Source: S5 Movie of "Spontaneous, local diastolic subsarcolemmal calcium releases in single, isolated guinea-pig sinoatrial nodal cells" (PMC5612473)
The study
The authors image calcium in single pacemaker cells enzymatically isolated from the guinea-pig sinoatrial node, and in rabbit cells for comparison, at baseline and during beta-adrenergic stimulation with isoproterenol.

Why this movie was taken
Line-scan confocal imaging samples only one line of a cell, so a few spontaneously beating guinea-pig cells were also filmed in 2D. This is the third example cell, in control conditions (no isoproterenol), at about 35 °C. Single grayscale panel, 512 x 160 pixels. Cells were loaded with Fluo-4 AM, a calcium indicator that is brighter when calcium rises. Widefield fluorescence, 63x oil lens, high-speed CCD camera, acquired at 100 frames per second; recordings were kept under 10 s. The file has 553 frames; playback speed relative to real time is not stated. No clock or scale bar is visible in the frames supplied. The paper does not identify the other objects in the field.

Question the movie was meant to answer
How does the calcium signal vary in space and time across the cell during spontaneous beating, including in the intervals between beats?

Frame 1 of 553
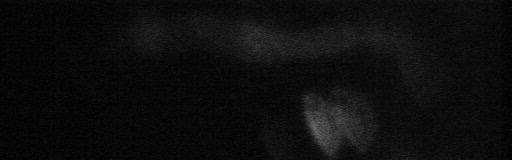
The long, thin, curved cell is probably the pacemaker cell of interest, isolated from the guinea-pig sinoatrial node and so beating, if it does, without electrical coupling to neighbours. In such cells, each action potential opens L-type calcium channels in the surface membrane, and the entering calcium triggers ryanodine receptors to release more from the sarcoplasmic reticulum. SERCA then pumps calcium back into the store, and sodium-calcium exchange expels the rest. Between beats, currents including the funny current depolarize the membrane again. In rabbit pacemaker cells, local releases late in this interval can add inward exchanger current and hasten the next beat (PMC3695077). The movie asks whether calcium here rises everywhere together with each beat, and whether anything local happens between beats.

The cell's calcium level cannot be judged yet. Fluo-4 is dim along its whole length and no release site stands out, but the cell-free background is almost black and the neighbour is cut by straight, shadowed edges, so the field is probably not fully lit. The broad, slightly brighter mid-cell region may be a thicker or nuclear part, since widefield signal sums through depth. The compact, brighter neighbour is unidentified; it could be a rounded or damaged cell holding more calcium or more dye.

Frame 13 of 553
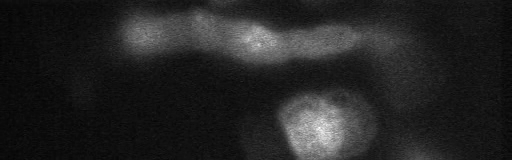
The elongated cell shows no calcium event that can be trusted here, because the illumination is still coming on. Fluo-4 brightens steadily in the elongated cell, but the compact neighbour brightens about as steeply over the same frames, and the cell-free background doubles. The straight, shadowed edge across the neighbour also recedes, so its widening outline is the lit area growing, not contraction, and the shared timing does not mean that the two are electrically coupled.

What can be read is structure. The cell is a single spindle with a thick end, a bright mid-cell patch, a narrow segment and a faint extension beyond its thin end. The middle stays brightest, perhaps because it is thicker or holds the nucleus. No part brightens as a front or a discrete spot, but a small release would be hidden by the rising light, so these frames say nothing about whether the cell is in diastole or starting a beat.

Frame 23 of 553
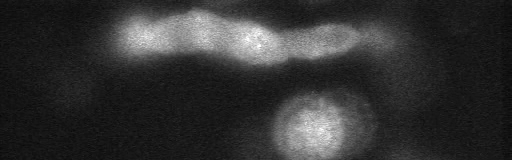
The elongated cell begins the upstroke of a beat. Once the neighbour has levelled off at about frame 15, its signal stays flat or falls slightly, while the elongated cell keeps climbing: slowly from about 18 to 22, then faster into 23, and along its whole length. This slow foot could be calcium released locally before the action potential, or the earliest calcium entry; the thick end's share is uncertain because the light was still spreading there. The faster rise has no travelling front, which fits an action potential opening L-type channels together and recruiting ryanodine receptors cell-wide.

The narrow segment is now brighter at its lower margin than in its core. Release may be stronger beneath the membrane, as expected if T-tubules are sparse, though cell thickness or focus could contribute. The small bright spot on the upper edge was there before the rise, so it is more likely structure than a local release. No shortening is visible.

The neighbour takes no part, which argues against coupled beating.

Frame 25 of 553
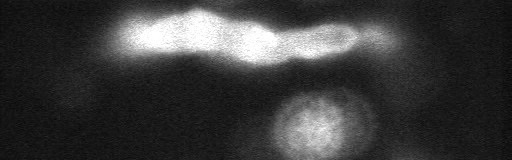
The elongated cell reaches the strongest calcium signal so far, with release outpacing removal by SERCA and the sodium-calcium exchanger. Fluo-4 climbs strongly over two frames along the whole length, again without a travelling front, which favours an action potential recruiting ryanodine receptors throughout the cell over a propagating calcium wave. The neighbour stays level, so changing illumination cannot explain this rise.

The thick regions largely reach display white, hiding local differences in release there. The narrow segment stays readable: its margins, especially the lower one, roughly double, while an oval core near the thin end rises by about 80%. Core and margin climb in the same frames, so the core rises less rather than visibly later. That fits calcium entering and being released beneath the membrane and reaching the centre at a lower level. The core could also be a nucleus, which has no release store of its own inside, or a place where out-of-focus light dilutes the change.

The outline has barely moved, as expected if myofilament shortening lags calcium, or if this cell contracts weakly.

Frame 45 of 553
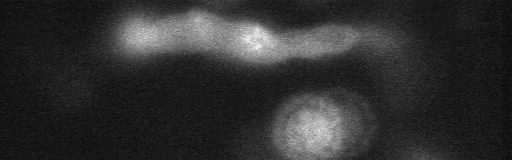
The elongated cell clears its calcium transient and, partway down, probably releases calcium locally. Fluo-4 has fallen from a peak at frame 25 along the whole cell, losing half its rise within about six frames and the rest more slowly. The likely sequence is that ryanodine receptor release ends, SERCA refills the store and sodium-calcium exchange extrudes the rest; the exchanger's inward current would help drive the next depolarization. The neighbour falls only slightly, so lamp changes or bleaching do not explain the decline.

At frame 44 a small spot flashes on the lower edge where the narrow segment meets the mid-cell, about 30% above its surroundings, and it is much weaker at 45. It appears 19 frames after the peak, while the rest of the cell keeps dimming, so a cluster of ryanodine receptors has probably reopened early. In rabbit pacemaker cells, local releases also begin on the falling part of the transient (PMC3695077).

The mid-cell patch stays brightest. In the narrow segment the margin-to-core contrast fades, as expected if calcium evens out by diffusion. Clear shortening is still not visible.

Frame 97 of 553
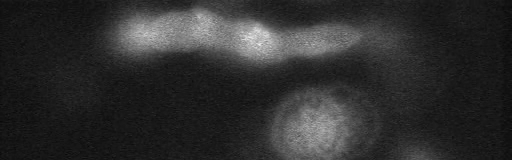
The elongated cell spends most of this interval clearing calcium, then begins to rise again. Through about frame 88, Fluo-4 falls slowly along the whole cell, with most of the loss early. This fits the tail of removal by SERCA and sodium-calcium exchange, running into diastole. The spot on the upper edge persists at low calcium, which supports a fixed structure over a transient local release.

From about frame 90 the trend reverses. By 97 the segment between the thick end and the mid-cell is more than 20% above its diastolic level and the narrow segment about 20%, while the extreme thick end and the mid-cell patch have risen less. The rise accelerates frame by frame with no sharp spot or front. It could be many small late-diastolic releases merging, as in rabbit pacemaker cells (PMC3695077), or early calcium entry as the membrane depolarizes.

The neighbour dims and its outline blurs into concentric rings, suggesting a focus shift there. That dimming is opposite to the elongated cell's brightening, so focus is unlikely to be the main cause, though it may alter the cell's outline.

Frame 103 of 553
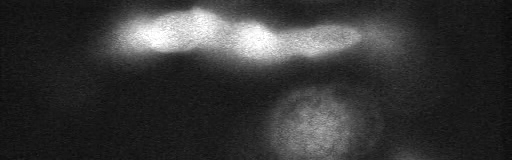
The elongated cell fires a second beat, so it is cycling spontaneously. Fluo-4 is already climbing at 97 and 98, quickens at 99, jumps almost everywhere at 100, peaks at 101 and is falling by 103. The neighbour stays nearly steady and the cell-free background hardly changes, ruling out lamp change. The jump reaches half its height within about one frame everywhere, which again fits an action potential opening L-type channels and triggering ryanodine receptors; the early fall fits release ending while SERCA and sodium-calcium exchange continue.

The jump grows out of the brightening seen at 97, so that was real calcium rising late in diastole. At 98 and 99 the thick part of the cell and the lower edge where the narrow segment meets the mid-cell are ahead, so this early phase is patchy, unlike the nearly synchronous jump that follows.

Peaks 76 frames apart give about 0.76 s per cycle if each frame is one 10 ms exposure.

The narrow segment's margin brightens more than its oval core, without a clear delay, and the contrast then lessens; this still fits stronger release beneath the membrane, or a nucleus.

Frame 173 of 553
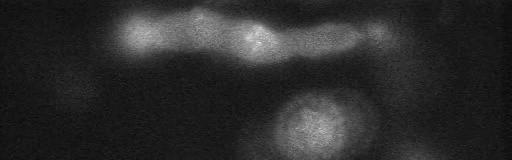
The elongated cell finishes clearing its second transient, passes through diastole and then releases calcium locally beyond its thin end. Fluo-4 falls most by about frame 126, then slowly to about 150, as expected when SERCA and sodium-calcium exchange slow as calcium declines. This repeats the first decay, again without a travelling front.

As the cytosol dims, fine bright points stand out in the mid-cell patch and near the upper edge. They persist through the low-calcium phase, so they are more likely fixed structures, perhaps organelles that trapped dye, than diastolic releases.

At frame 173, 72 frames after the peak, a compact spot appears in the extension within a single frame, rising to about 70% above its diastolic level. That suddenness fits a group of ryanodine receptors opening together. The neighbour also brightens and sharpens from about 165 to 178, so a focus shift is under way, but it is gradual and cannot produce a one-frame local flash. The shift does confuse the broader, slower brightening of the cell at this time.

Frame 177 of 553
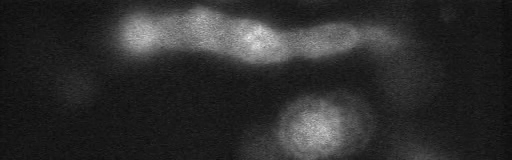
The elongated cell remains in late diastole, with calcium creeping up and no upstroke yet. The spot in the extension beyond the thin end spreads into a broader glow and stays more than 40% above its diastolic level, so calcium released there persists and diffuses rather than vanishing. The release visibly spreads into the tip beside it but launches no front along the cell.

By 177 Fluo-4 is also higher in the narrow segment and between the thick end and mid-cell, about a fifth above diastole, and still growing from frame to frame. The earlier peaks predict another beat at about this time, so the membrane is probably nearing threshold as the funny current, sodium-calcium exchange and other pacemaker currents depolarize it. Diffuse late-diastolic release could explain the rise. The neighbour is still sharpening, so focus probably adds to it in this cycle, and the cell's share of the change is uncertain.

The mid-cell bright points persist in nearly the same places through every frame, which strengthens the case for fixed, dye-rich structures.

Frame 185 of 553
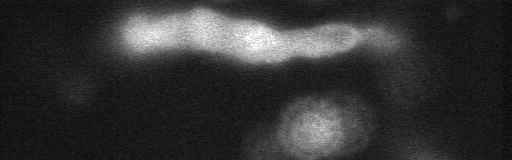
The elongated cell fires a third beat, about when the earlier rhythm predicted. Fluo-4 is already rising between 177 and 178, quickens at 179, jumps along the whole cell at 180, peaks at 181 and is falling by 182, while the neighbour has levelled off. The main jump takes about two frames, roughly 20 ms at 10 ms per frame, with no front, again fitting an action potential that triggers ryanodine receptors cell-wide. It grows smoothly out of the late-diastolic rise, and that rise continues after the neighbour stops brightening, so focus does not explain all of it.

The extension beyond the thin end was already high from its local release, and the beat adds to it. The release led the jump by about seven frames, or 70 ms, without spreading inward as a wave, so it may have contributed exchanger current but did not carry the beat across the cell. Peaks 80 frames apart give about 0.80 s.

The narrow segment's oval core again rises less than its margin. The mid-cell patch blends into its surroundings at 180, then stands out as they dim, as expected of a region with a high resting signal and a small relative rise. Clear shortening is still not visible.

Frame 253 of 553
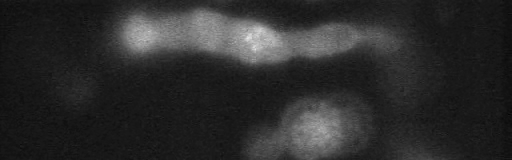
The elongated cell clears its third transient, returns to diastole and begins another slow calcium rise. Fluo-4 falls most by frame 196, less by 208, then barely to about 242, repeating the fast-then-slow decay expected as SERCA and sodium-calcium exchange lower their own substrate. The decline is cell-wide, with no front.

The narrow segment's oval core never outshines its margin as calcium falls; the contrast simply fades. That is expected if extra calcium beneath the membrane diffuses inward, and it neither proves nor excludes a nucleus there. The mid-cell patch and its fixed bright points outlast the rest.

From about frame 245 calcium turns upward, and by 253, 72 frames after the last peak, the narrow segment and the stretch from the thick end to mid-cell are about 14-16% above diastole. The neighbour dims slightly over the same frames and the cell-free background is flat, so neither focus nor light explains it. A similar rise preceded the last two beats. This is probably a repeated late-diastolic calcium rise, from small releases or early calcium entry; no discrete spot is resolved in it.

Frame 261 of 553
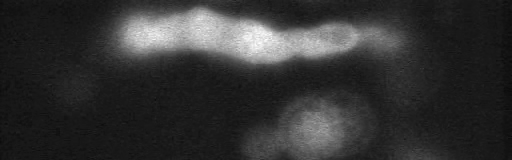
The elongated cell fires a fourth beat on schedule. Fluo-4 keeps climbing from 253 to 255, jumps along the whole cell at 256, peaks at 257 and is clearly falling by 260-261, while the neighbour changes little. The absence of a front again fits an action potential triggering ryanodine receptors cell-wide. The late-diastolic rise accelerates straight into the jump, and at 255 the lower edge where the narrow segment meets the mid-cell is already ahead of its surroundings, as it was before the second beat. Peaks 76, 80 and 76 frames apart, about 0.76-0.80 s at 10 ms per frame, show fairly regular pacing.

The narrow segment's oval core rises less than its margin for the fourth time and is still darker at 261, consistent with stronger release beneath the membrane, less signal change there, or a nucleus.

The faint extension beyond the thin end also brightens and fades with the beat, so it belongs to this cell. The cell's ends and lower edge stay within a very small distance of their resting places, so no clear contraction accompanies this transient.

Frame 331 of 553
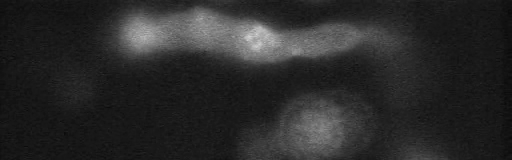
The elongated cell clears its fourth transient, then late in diastole releases calcium locally at its lower edge. Fluo-4 falls cell-wide, mostly by frame 284 and little after about 296, the same fast-then-slow decay as SERCA and sodium-calcium exchange lower cytosolic calcium. The narrow segment's margin-to-core contrast fades without reversing. From about 324 calcium begins to creep up in the thick part and the narrow segment while the neighbour dims slightly, so the late-diastolic rise starts early in this cycle.

At frame 331, 74 frames after the last peak, a small bright spot jumps up on the lower edge where the narrow segment meets the mid-cell, about 40% above its diastolic level. It is barely suggested at 330. The spot lies where one flashed at frame 44, during the first decay, so this is probably a preferred site where a cluster of ryanodine receptors beneath the membrane opens spontaneously. Such release could feed inward exchanger current, but one event cannot show any role in pacing. A moving particle is unlikely, given the return to the same place.

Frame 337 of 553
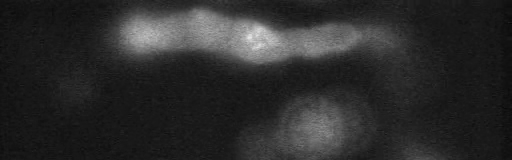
The elongated cell stays in late diastole, and the local release at 331 spreads a short way as it fades. The spot drops by about half at 332 but remains some 15-20% above diastole. Over the next three or four frames the lower margin of the narrow segment brightens outward from it, over about half of that segment's length and to about 20-25%. A small cluster of ryanodine receptors may have recruited its neighbours along the membrane, and calcium would also diffuse away. Some of this could instead be the general late-diastolic rise, since the thick part brightens too. In guinea-pig and rabbit pacemaker cells, some local releases travel a limited distance before dying out or merging with the transient (PMC5500000).

By 337 Fluo-4 is clearly higher in most of the cell, about 14% at the thick end and 18-24% in the segments beside the mid-cell, while the neighbour does not brighten. No upstroke has come 80 frames after the last peak, so this cycle is at least as long as the longest so far, even though its calcium rise began early.

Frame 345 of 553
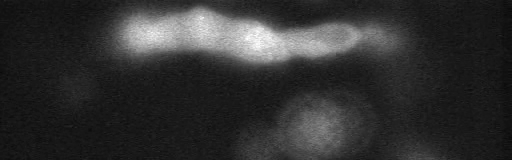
The elongated cell fires a fifth beat, this one slightly late. Fluo-4 keeps rising from 337 through 339, jumps along the whole cell at 340, peaks at 341 and is clearly falling by 345, while the neighbour stays steady. The late-diastolic rise therefore builds continuously into the beat. The cell-wide jump again fits an action potential opening L-type channels and triggering ryanodine receptors.

The last peak-to-peak interval is 84 frames, about 0.84 s at 10 ms per frame, against 76-80 before. The local release at 331 came about nine frames, or 90 ms, before the jump, so it belongs to the late-diastolic rise, but the jump does not spread from that site. Nor did this cycle shorten, so the movie gives no evidence that this release hastened the beat; one cycle cannot exclude a small exchanger contribution.

The narrow segment's oval core rises less than its margin for the fifth time and remains darker at 345. The extension beyond the thin end brightens with the beat again, supporting its place in this cell.

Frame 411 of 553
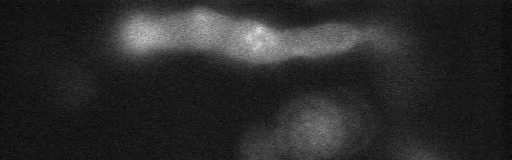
The elongated cell clears its fifth transient, and in mid-diastole releases calcium in the extension beyond its thin end. Fluo-4 falls along the whole cell, most by frame 367, then slowly to about 389-400, while the neighbour changes little; this again fits SERCA and sodium-calcium exchange slowing as calcium falls. The narrow segment's oval core merges with its margin, and the mid-cell bright points persist, as expected of fixed structures.

At frame 386 a compact spot flashes in the extension, about 60% above its resting level within one frame, and fades over the next four or five frames, roughly 50 ms at 10 ms per frame. It sits where the spot at 173 appeared and is as large, but comes only 45 frames after the peak. It spreads a little within the extension; the rest of the cell does not respond and no beat follows soon. A solitary release at this stage is therefore not enough to trigger a beat.

By 411, 70 frames after the last peak, most of the cell is about 10-20% above diastole with the neighbour unchanged, another late-diastolic rise. At that frame a spot lights up on the lower edge near where the narrow segment meets the mid-cell, the site seen at 331.

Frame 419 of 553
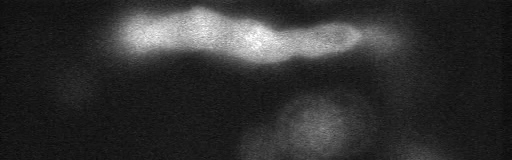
The elongated cell fires a sixth beat, a little early, after two local releases in quick succession. The spot at the lower-edge site, lit at 411, is still raised at 412, and a second spot then jumps up in the extension beyond the thin end, about half again its earlier level. Calcium also keeps rising across the cell through 413, jumps everywhere at 414, peaks at 415 and falls by 419, while the neighbour stays steady. No front sweeps from either site, so the jump again fits an action potential triggering ryanodine receptors cell-wide.

The interval from the last peak is 74 frames, about 0.74 s at 10 ms per frame and the shortest so far. It contains three discrete releases, more than any other cycle, but the cycle with the spot at 331 was the longest, so the movie does not show that these releases set the pace. The late ones could equally be a result of the membrane nearing threshold.

At 414 the thick region is patchy, with a bright stretch running down to its lower edge, before evening out somewhat at 415; release probably rises unevenly. The narrow segment's core again rises less than its margin.

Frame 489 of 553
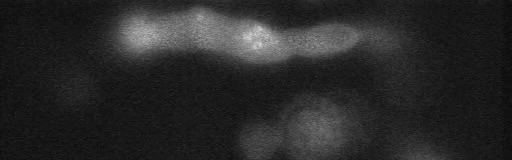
The elongated cell clears its sixth transient and is now late in diastole, with the next beat due. Fluo-4 falls along the whole cell, mostly by about frame 442, then little through 477, while the neighbour's core changes little. This repeats the fast-then-slow decay expected as SERCA and sodium-calcium exchange run down the cytosolic calcium they remove. The narrow segment's oval core again fades into its surroundings without outshining the margin, and the mid-cell points persist. A faint flicker on the lower edge of the mid-cell at about 473 may be a small local release, but it is too weak to be sure.

From about 485 calcium turns upward again. By 489 the narrow segment and the stretch between thick end and mid-cell are about 10% above diastole, while the mid-cell patch has hardly changed. The neighbour does not brighten, so this is probably the same late-diastolic rise as before earlier beats rather than focus, though this frame is grainier.

No distinct spot appears at the lower-edge site or in the extension. No upstroke has come 74 frames after the last peak, so this cycle is already at least as long as the shortest one.

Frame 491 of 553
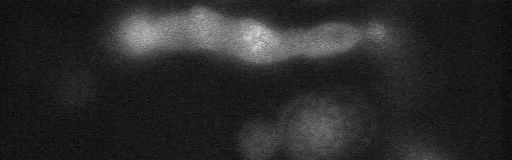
The elongated cell, still in late diastole, now releases calcium locally in the extension beyond its thin end. A compact spot about half as wide as the narrow segment is absent at 489 and 490 and distinct at 491, more than 50% above its previous level. That abrupt onset, within one frame or about 10 ms, fits a group of ryanodine receptors opening together. The adjacent narrow segment and the neighbour barely change in that step, so neither an action potential nor a general focus shift explains it.

Spots appeared at this same place at 173, 386 and 412, so this is probably a recurrent release site. Three of the four came late, 71-76 frames after a peak, and one at 45, so the site fires more often near the end of diastole but is not locked to it. Sodium-calcium exchange could turn such release into depolarizing inward current. The rest of the cell is also in its slow late-diastolic rise, but no upstroke has followed yet, so any influence on the beat remains untested.

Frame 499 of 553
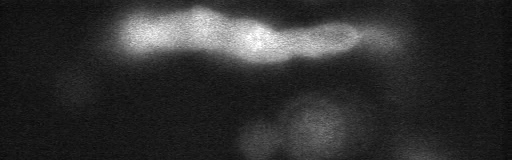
The elongated cell fires a seventh beat, just after the local release beyond its thin end. That spot persists and broadens at 492, while the rest of the cell keeps rising; at 493 the lower edge where the narrow segment meets the mid-cell also stands out. Fluo-4 then jumps along the whole cell at 494, peaks at 495 and falls by 499, while the neighbour stays steady. No front sweeps inward from the spot, so an action potential probably recruited ryanodine receptors cell-wide, as before.

The release led the jump by about three frames, roughly 30 ms. Its exchanger current could have added a final push, but the causation could run the other way: in mouse pacemaker cells, Cav1.3 channels open in the voltage range of late depolarization, and blocking them disrupts local releases (PMC8997967). The interval from the last peak is 80 frames, about 0.80 s and mid-range, so the cycle was not unusually short.

The narrow segment's oval core again rises less than its margin and is still darker at 499.

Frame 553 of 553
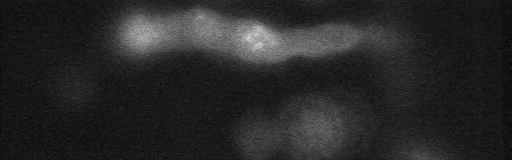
The elongated cell clears its seventh transient and, as the movie ends in diastole, releases calcium once more at its lower edge. Fluo-4 falls along the whole cell, mostly by frame 517 and little after about 535, while the neighbour's core changes little. This is the same decay as before, as SERCA and sodium-calcium exchange bring cytosolic calcium down. The narrow segment's margin-to-core contrast again fades without reversing, and the mid-cell points stay in place.

At 551 a small spot jumps up where the narrow segment meets the mid-cell, about 25-30% above its resting level, holds at 552 and widens as it starts to fade at 553. It is the site of the spots at 44, 331 and 411, here 56 frames after the peak. The extension beyond the thin end shows no spot before the movie stops.

Overall, seven cell-wide transients came 74-84 frames apart, about 0.78 s on average at 10 ms per frame. Between beats, two sites released calcium repeatedly, each at least four times, and most of the cell rose slowly before each beat that could be judged. Neither site launched a wave across the cell, and their influence on pacing remains unresolved.

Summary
The elongated cell beats spontaneously. Each action potential probably opens L-type calcium channels, and the entering calcium triggers ryanodine receptors to release more from the sarcoplasmic reticulum. SERCA and sodium-calcium exchange then clear it, while funny and exchanger currents are expected to drive the next depolarization.

Seven calcium transients peak at frames 25, 101, 181, 257, 341, 415 and 495 (about 0.24, 1.00, 1.80, 2.56, 3.40, 4.14 and 4.94 s, if each of the 553 frames, all of which differ, is one 10 ms exposure). Intervals of 0.74-0.84 s, averaging 0.78 s, show fairly regular pacing. Before each of the six later beats calcium rises slowly for about 11-17 frames; it then jumps along the whole cell over about two frames, without a travelling front, and loses half its rise in about six. Between beats, two sites release calcium locally. The compact neighbour does not share the beats. Its brightening and changing outline in the first 15 or so frames are illumination coming on; later changes are mostly focus. The movie ends in diastole, during a local release.

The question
Largely answered. During beats, calcium rises almost synchronously: all parts of the elongated cell reach half-rise within about one frame, but not by the same amount. The narrow segment's core rises about 80%, its lower margin about 110-120%, and frame 414 is patchy. Display saturation hides detail in thick regions.

Between beats the cell is not quiet. The extension beyond the thin end releases calcium at 173, 386, 412 and 491; the lower edge where the narrow segment meets the mid-cell does so at 44, 331, 411 and 551. Each appears within about one frame as a compact spot and fades over a few frames or merges into the next beat. By four frames before each later peak, much of the cell has also risen about 10-25% above diastole, unevenly, while the neighbour usually stays level or dims; only before the third beat does focus clearly confuse this. The same slow rise precedes every complete beat in the companion movie of this cell in isoproterenol, beside a steady neighbour. After 331 release spreads a short way along the lower margin, but no spot launches a wave across the cell. Widefield blur hides smaller events, and any effect on pacing is unresolved.

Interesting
1. Two fixed sites fire repeatedly, at 45-76 frames after a peak in the extension and at 19-74 frames at the lower edge. They are probably preferred ryanodine receptor clusters. The mid-diastolic flash at 386 triggered no beat, so a lone release is not sufficient. The shortest cycle held three releases, but the longest held one, so no link to cycle length is shown. High confidence that the sites recur; low confidence about function. Test with voltage recording, ryanodine and block of low-voltage calcium channels.

2. The slow late-diastolic rise accelerates into every later beat and is uneven in space. In rabbit pacemaker cells a similar rise is built from many local releases (PMC3695077); here it could also include early calcium entry. High confidence in the rise, low in its source. Test with ryanodine, exchanger block and simultaneous voltage recording.

3. The narrow segment's core rises less than its margin in all seven beats, with no clear delay at this frame rate. Calcium may be released mainly beneath the membrane, but a nucleus or out-of-focus light could do this. The mid-cell patch clears more slowly than the rest and may be a nucleus. Test with nuclear and membrane dyes and transverse confocal line scans.

